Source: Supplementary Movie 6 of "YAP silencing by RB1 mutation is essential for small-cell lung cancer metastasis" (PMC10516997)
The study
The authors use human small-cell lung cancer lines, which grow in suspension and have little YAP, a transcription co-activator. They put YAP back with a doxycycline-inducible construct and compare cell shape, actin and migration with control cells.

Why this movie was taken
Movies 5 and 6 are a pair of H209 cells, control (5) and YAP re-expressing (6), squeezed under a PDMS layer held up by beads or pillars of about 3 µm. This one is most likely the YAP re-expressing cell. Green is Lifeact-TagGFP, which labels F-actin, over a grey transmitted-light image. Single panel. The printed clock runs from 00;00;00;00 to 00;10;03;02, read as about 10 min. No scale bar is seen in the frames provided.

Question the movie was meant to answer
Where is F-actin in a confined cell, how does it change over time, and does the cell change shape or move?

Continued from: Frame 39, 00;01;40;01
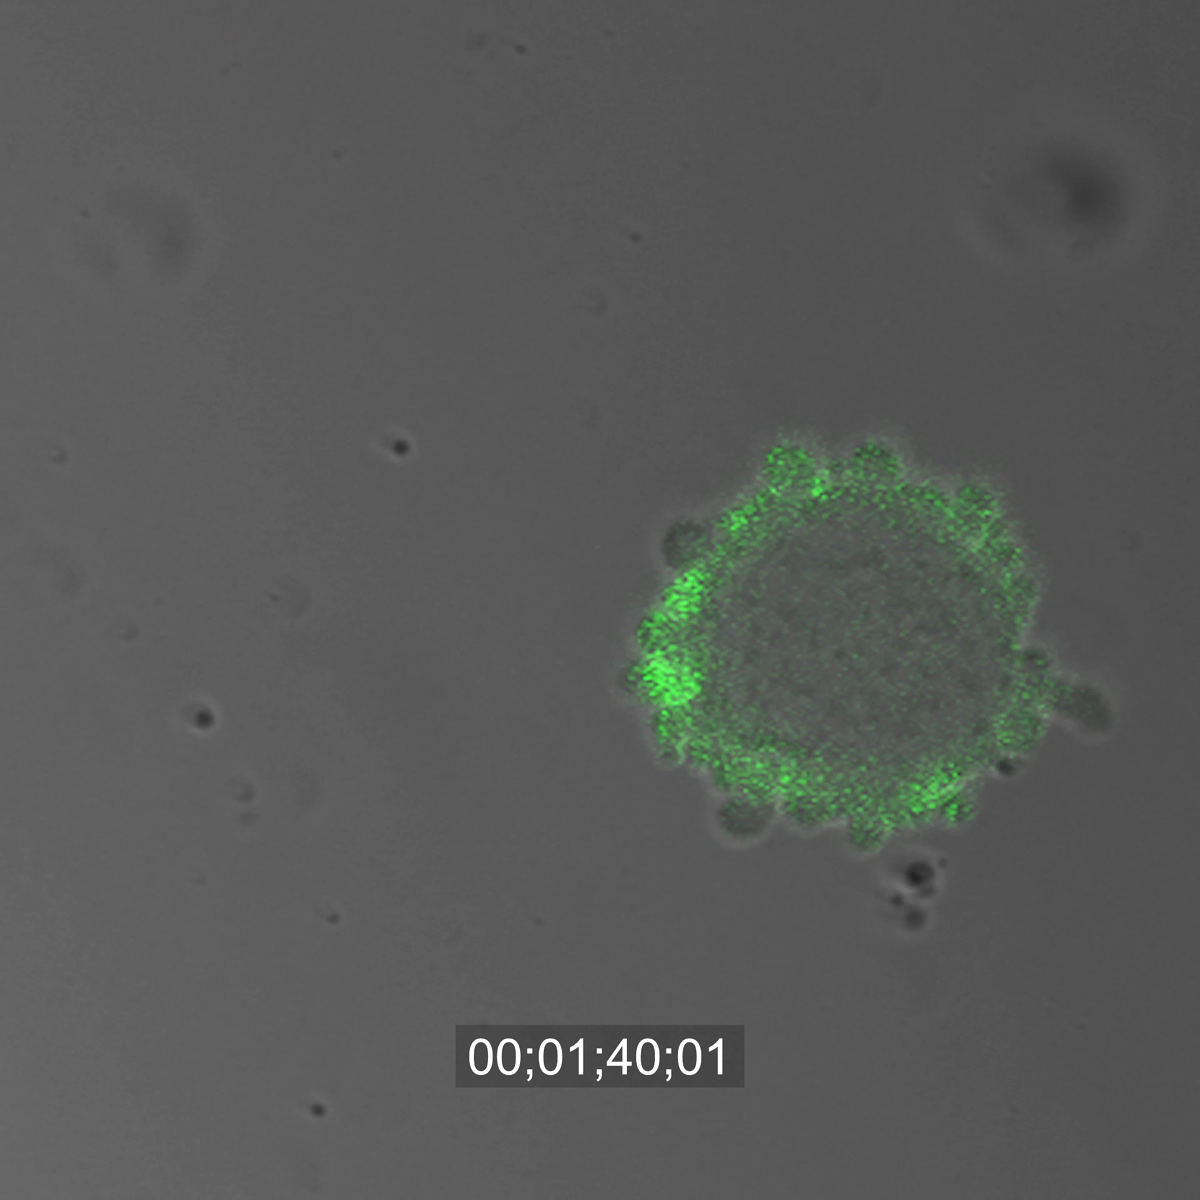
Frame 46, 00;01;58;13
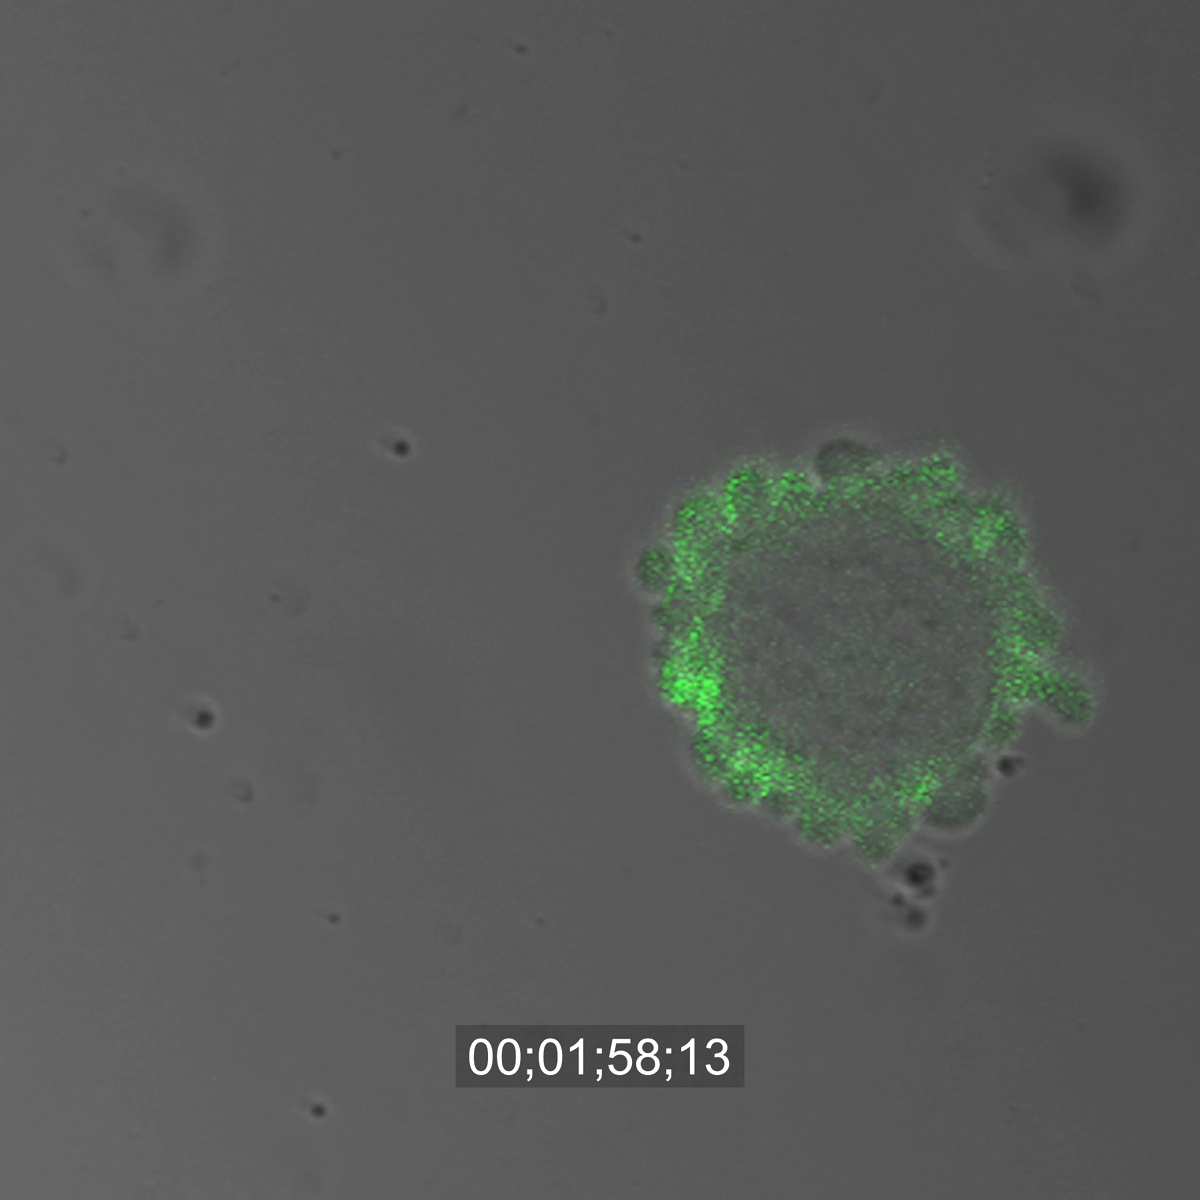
The cell rebuilds cortex in the lower right tube, more slowly than in its rounded blebs: within about 10 s Lifeact enters what had been a dim, bare-looking extension, reaching about a third of the rim's level, and by 1:58 it is at about half. By then the tube is slightly shorter and rooted in a bright F-actin wedge. Rounded blebs, such as the dim one at the upper left at 1:40, reach nearly the rim's level in one such step, so a long tube may be slower to supply with actin. F-actin at the root may mark where contraction will draw the tube in, but most of its length remains.

On the left, the cell pulls in its dense F-actin rim. The upper patch narrows to a short bright line, which then disperses, while the lower patch shrinks and the pointed edge retreats. The dim bleb above has meanwhile become a broad actin-filled lobe, and a small new bleb opens on its outer side.

A large Lifeact-poor bleb now bulges beside the fading lower right patch, again linking contracted cortex to blebbing. Another opens at the top. With new blebs on several sides, the earlier guess that left-side contraction pushes out the right side weakens; local weak spots fit better. The cell body still does not travel.

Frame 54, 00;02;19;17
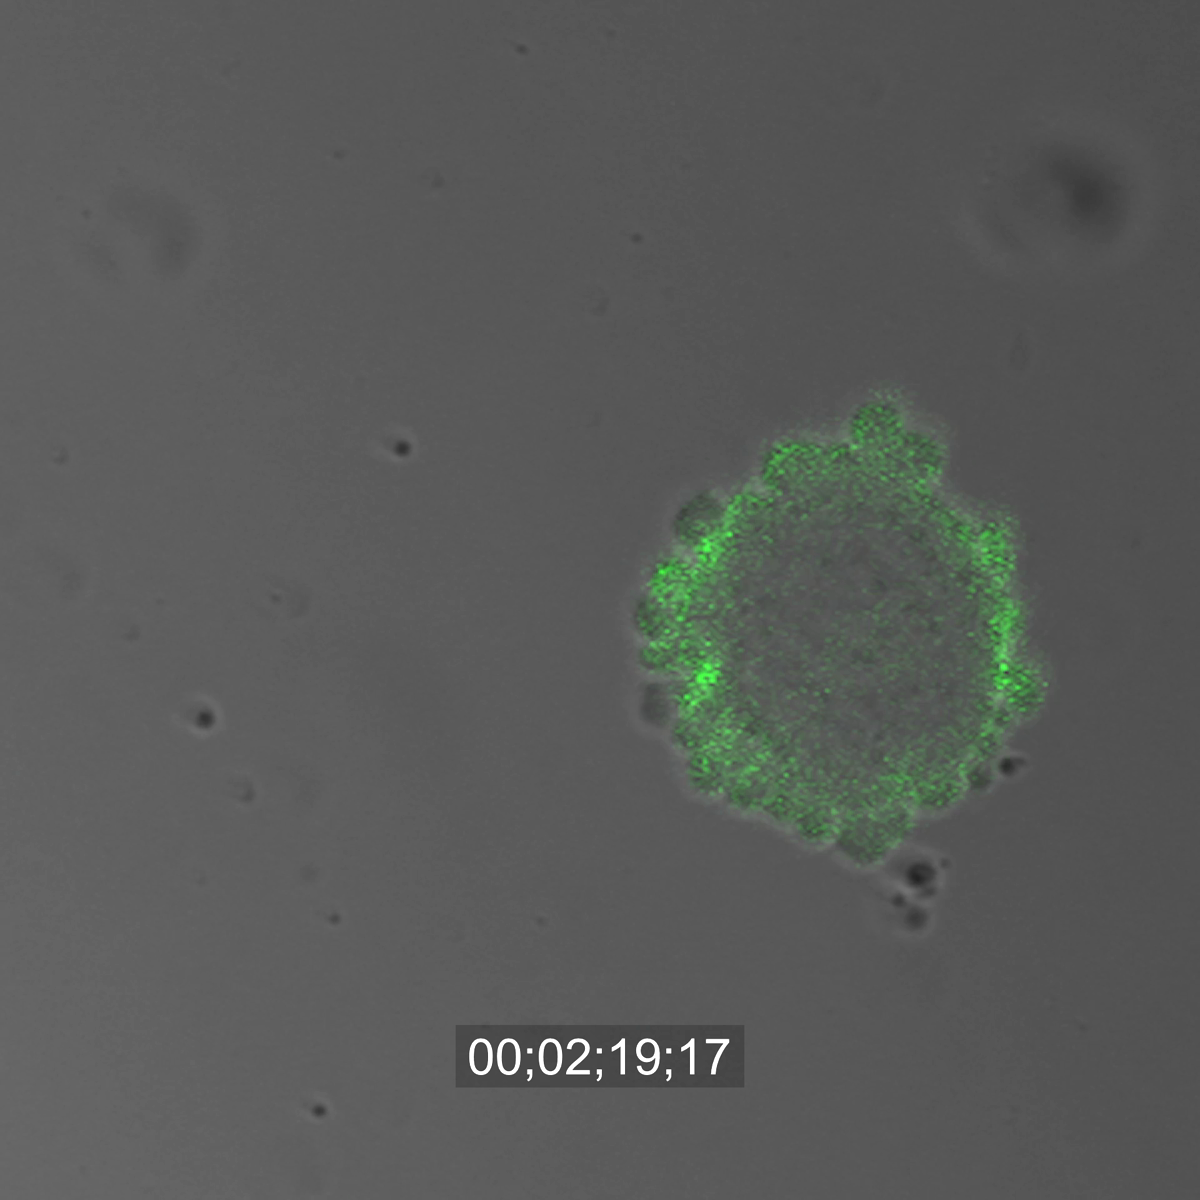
The cell draws in its lower right tube, as the F-actin at its root suggested: within one image renewal the tube shortens into a rounded knob, and by 2:19 it is a compact stub on a bright F-actin base. The large Lifeact-poor bleb on the lower right fills with F-actin by 2:09, then mostly sinks in. Both follow the earlier cycle of cortex rebuilding and contraction, probably driven by myosin II.

On the left, the dense patch that formed the rim now lies inside a row of blebs, with dim ones opening just outside it. Membrane has probably come away from this contracted cortex while the cortex is still dense, so it need not disperse first. At the top, a filled bleb gives way to a multi-lobed protrusion that already contains F-actin, so growth and refilling can both fit within about 10 s.

A dense F-actin band now also lines the right flank, weakening the earlier left-sided bias. The outline changes, but the cell body does not clearly travel.

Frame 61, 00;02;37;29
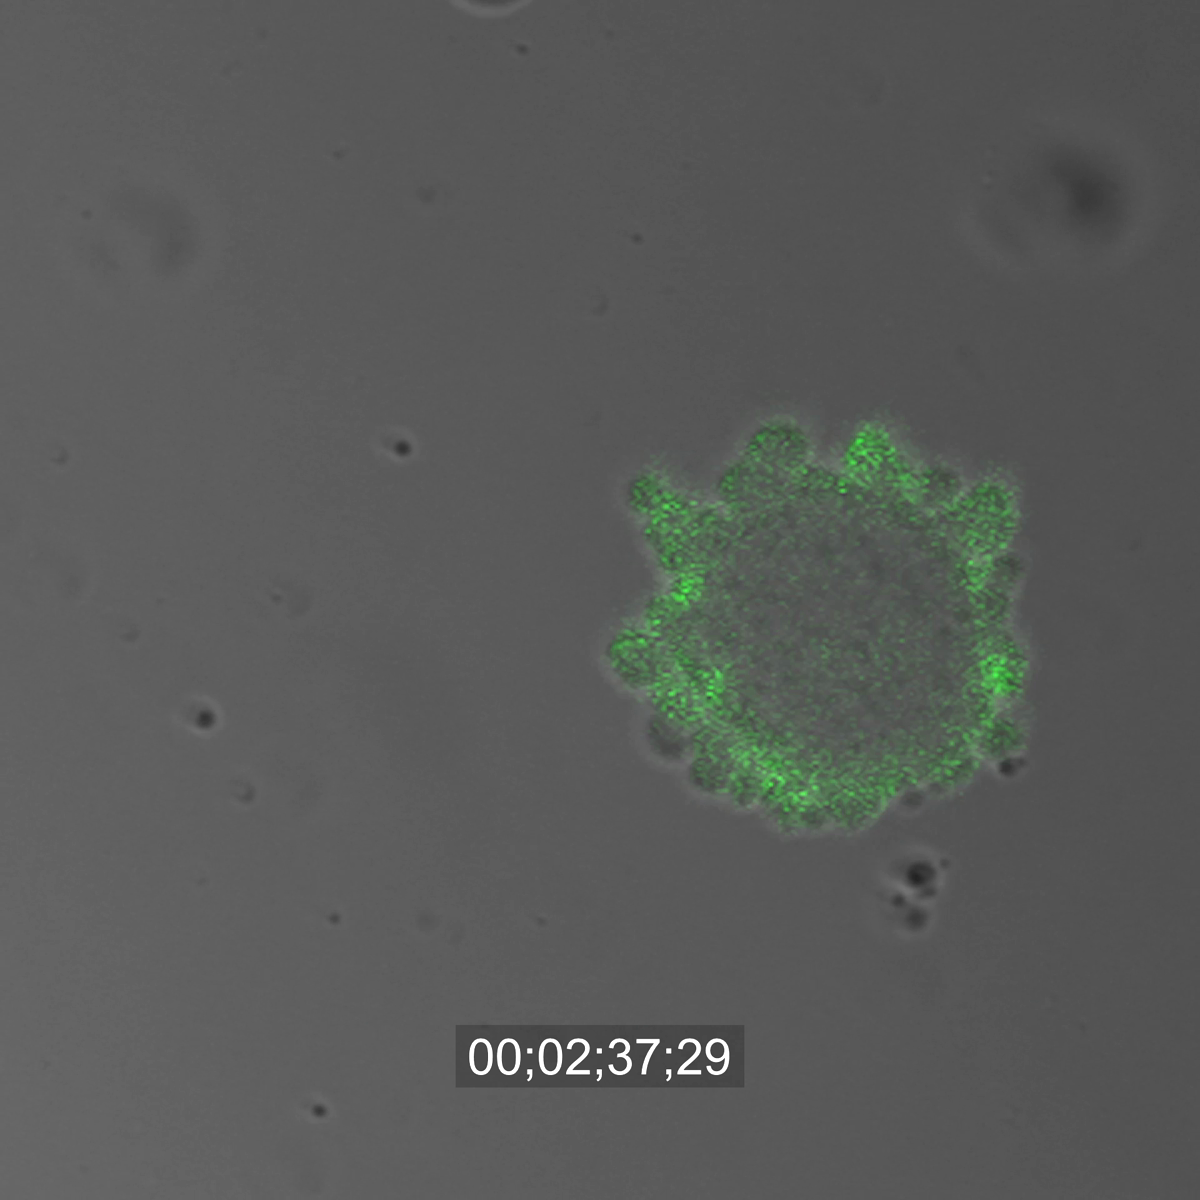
The cell launches two broad protrusions from its upper left and upper right shoulders, then builds F-actin into them within one image renewal. By 2:27 the upper left one, arising where a Lifeact-poor bleb had been, already holds some F-actin but keeps a dim tip, while the upper right one is a dim wedge. Ten seconds later both carry more F-actin and the left one is slightly shorter, so cortex rebuilding is probably turning expansion into retraction.

Elsewhere the cell pulls in older blebs: the lower right stub condenses into a dense F-actin patch, the multi-lobed top shrinks to a bright knob, and the bottom point flattens onto an actin-rich edge. The right-flank F-actin band breaks up as a Lifeact-poor bleb bulges beside its gap, so that band was transient; local cortical rupture or detachment could explain this. New dim blebs also flank the top knob. The cell body stays in place, with protrusion and retraction spread around the edge.

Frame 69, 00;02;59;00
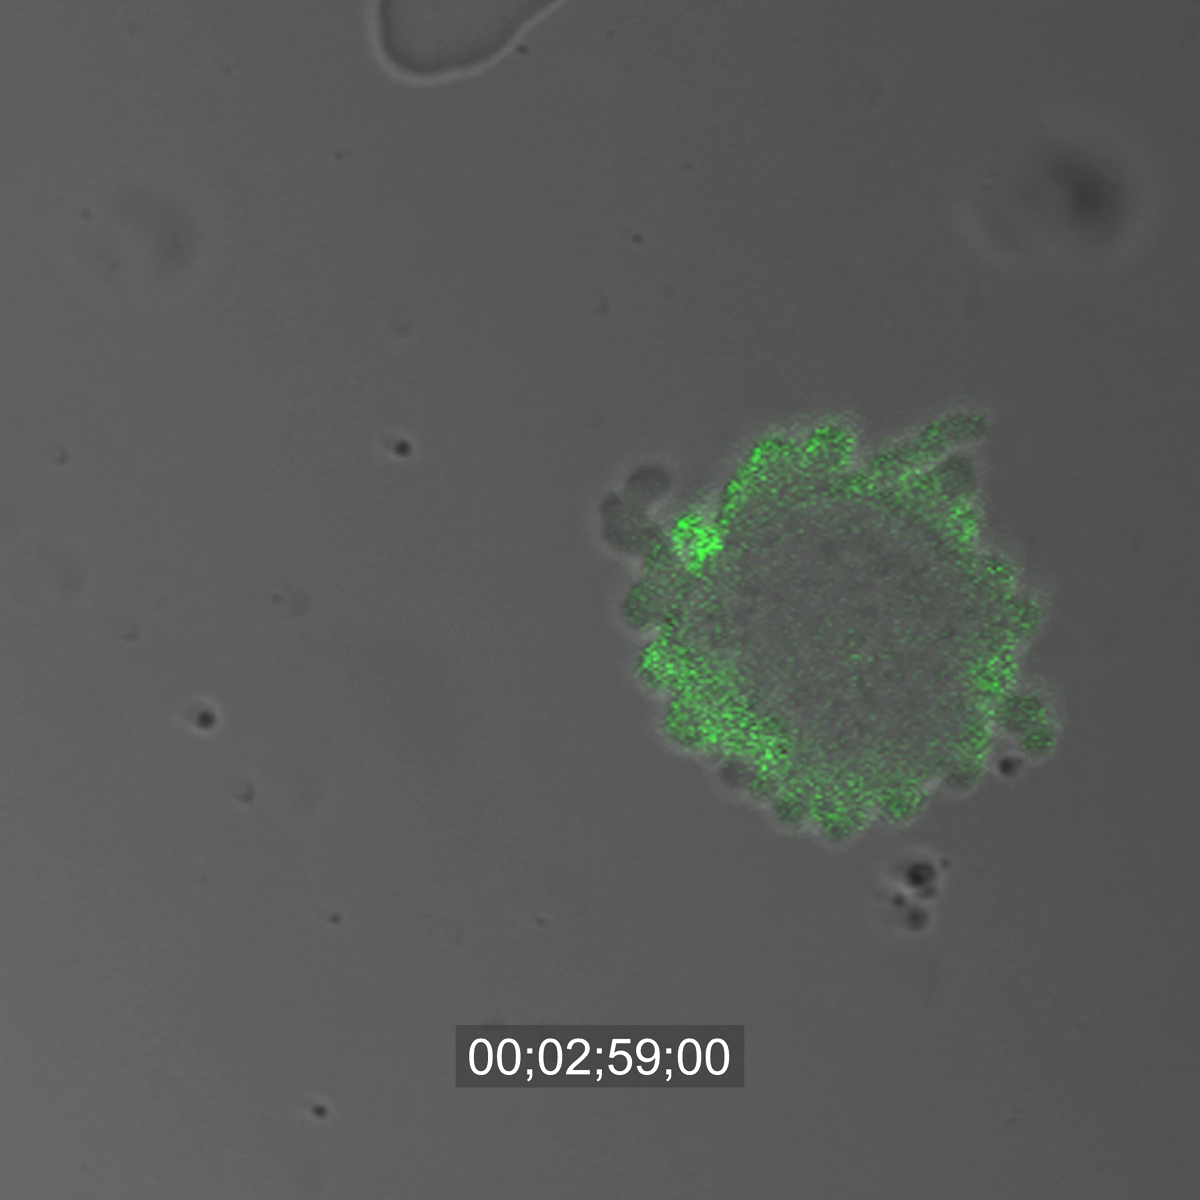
The cell pulls in its two shoulder protrusions, and the upper left one passes through the whole cycle. By 2:48 it is shorter and richer in F-actin; by 2:59 it has condensed into a dense rim patch with a Lifeact-poor, two-lobed bleb just outside. As on the left flank earlier, a bleb opens beside contracted cortex that is still dense. Local contraction probably tears the membrane off or opens a gap nearby, and the second lobe may have budded from the first.

The upper right protrusion and top knob flatten, then a slender finger already holding F-actin rises between their sites, with a dim bleb at its base. The dim double bleb that opens on the lower right by 2:48 gains F-actin within one renewal. The pointed left bleb also retreats, yet the actin-poor centre barely shifts.

A smooth, Lifeact-negative body advances into view beyond the cell. It could be another cell's large bleb or a fluid front; the frames cannot tell.

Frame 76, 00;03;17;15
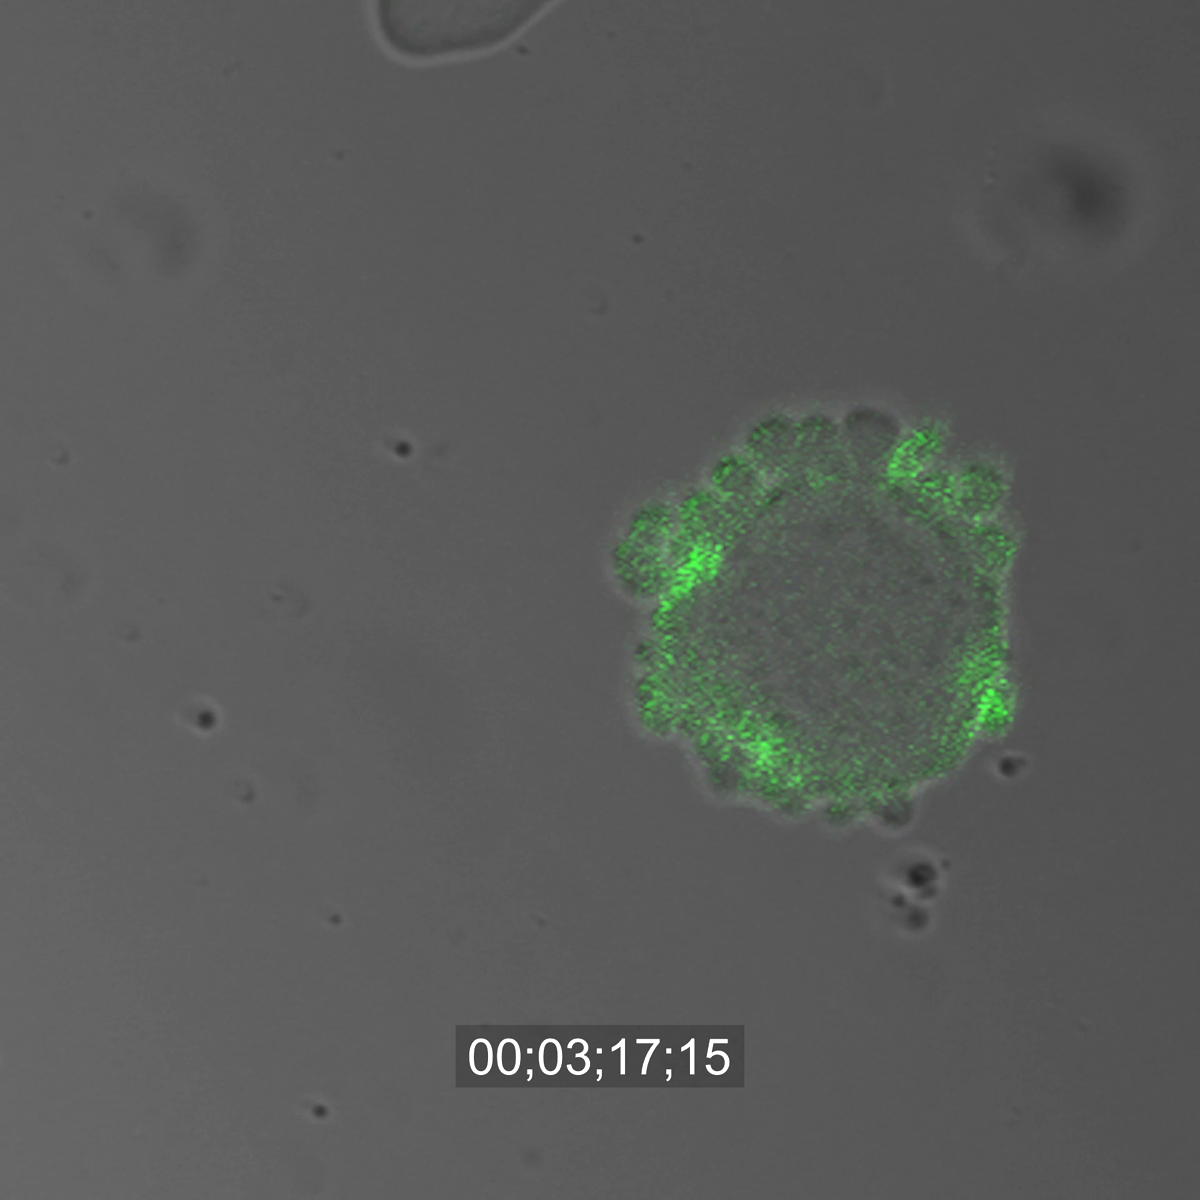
The cell draws in most of its long protrusions and becomes more compact, while shorter blebs open around its edge. On the upper left, the two-lobed bleb gains F-actin by 3:09 and is a broad, shorter lobe by 3:17. The dense patch at its base persists throughout, then spreads into a band along the cell edge. This old cortex outlasts the start of cortex rebuilding outside it, so its dismantling here is slower than in earlier blebs.

The upper right finger thickens, then collapses into an F-actin-rich knob; the lower right double bleb likewise condenses into a dense patch. Both fit contraction of rebuilt cortex, probably by myosin II. Along the top, the F-actin rim thins as a row of blebs rises, the Lifeact-poorest beside the knob, probably where the cortex has weakened or detached. The cell body still does not travel.

The smooth body beyond the cell withdraws slightly, arguing against a steadily advancing fluid front, though its identity remains unclear.

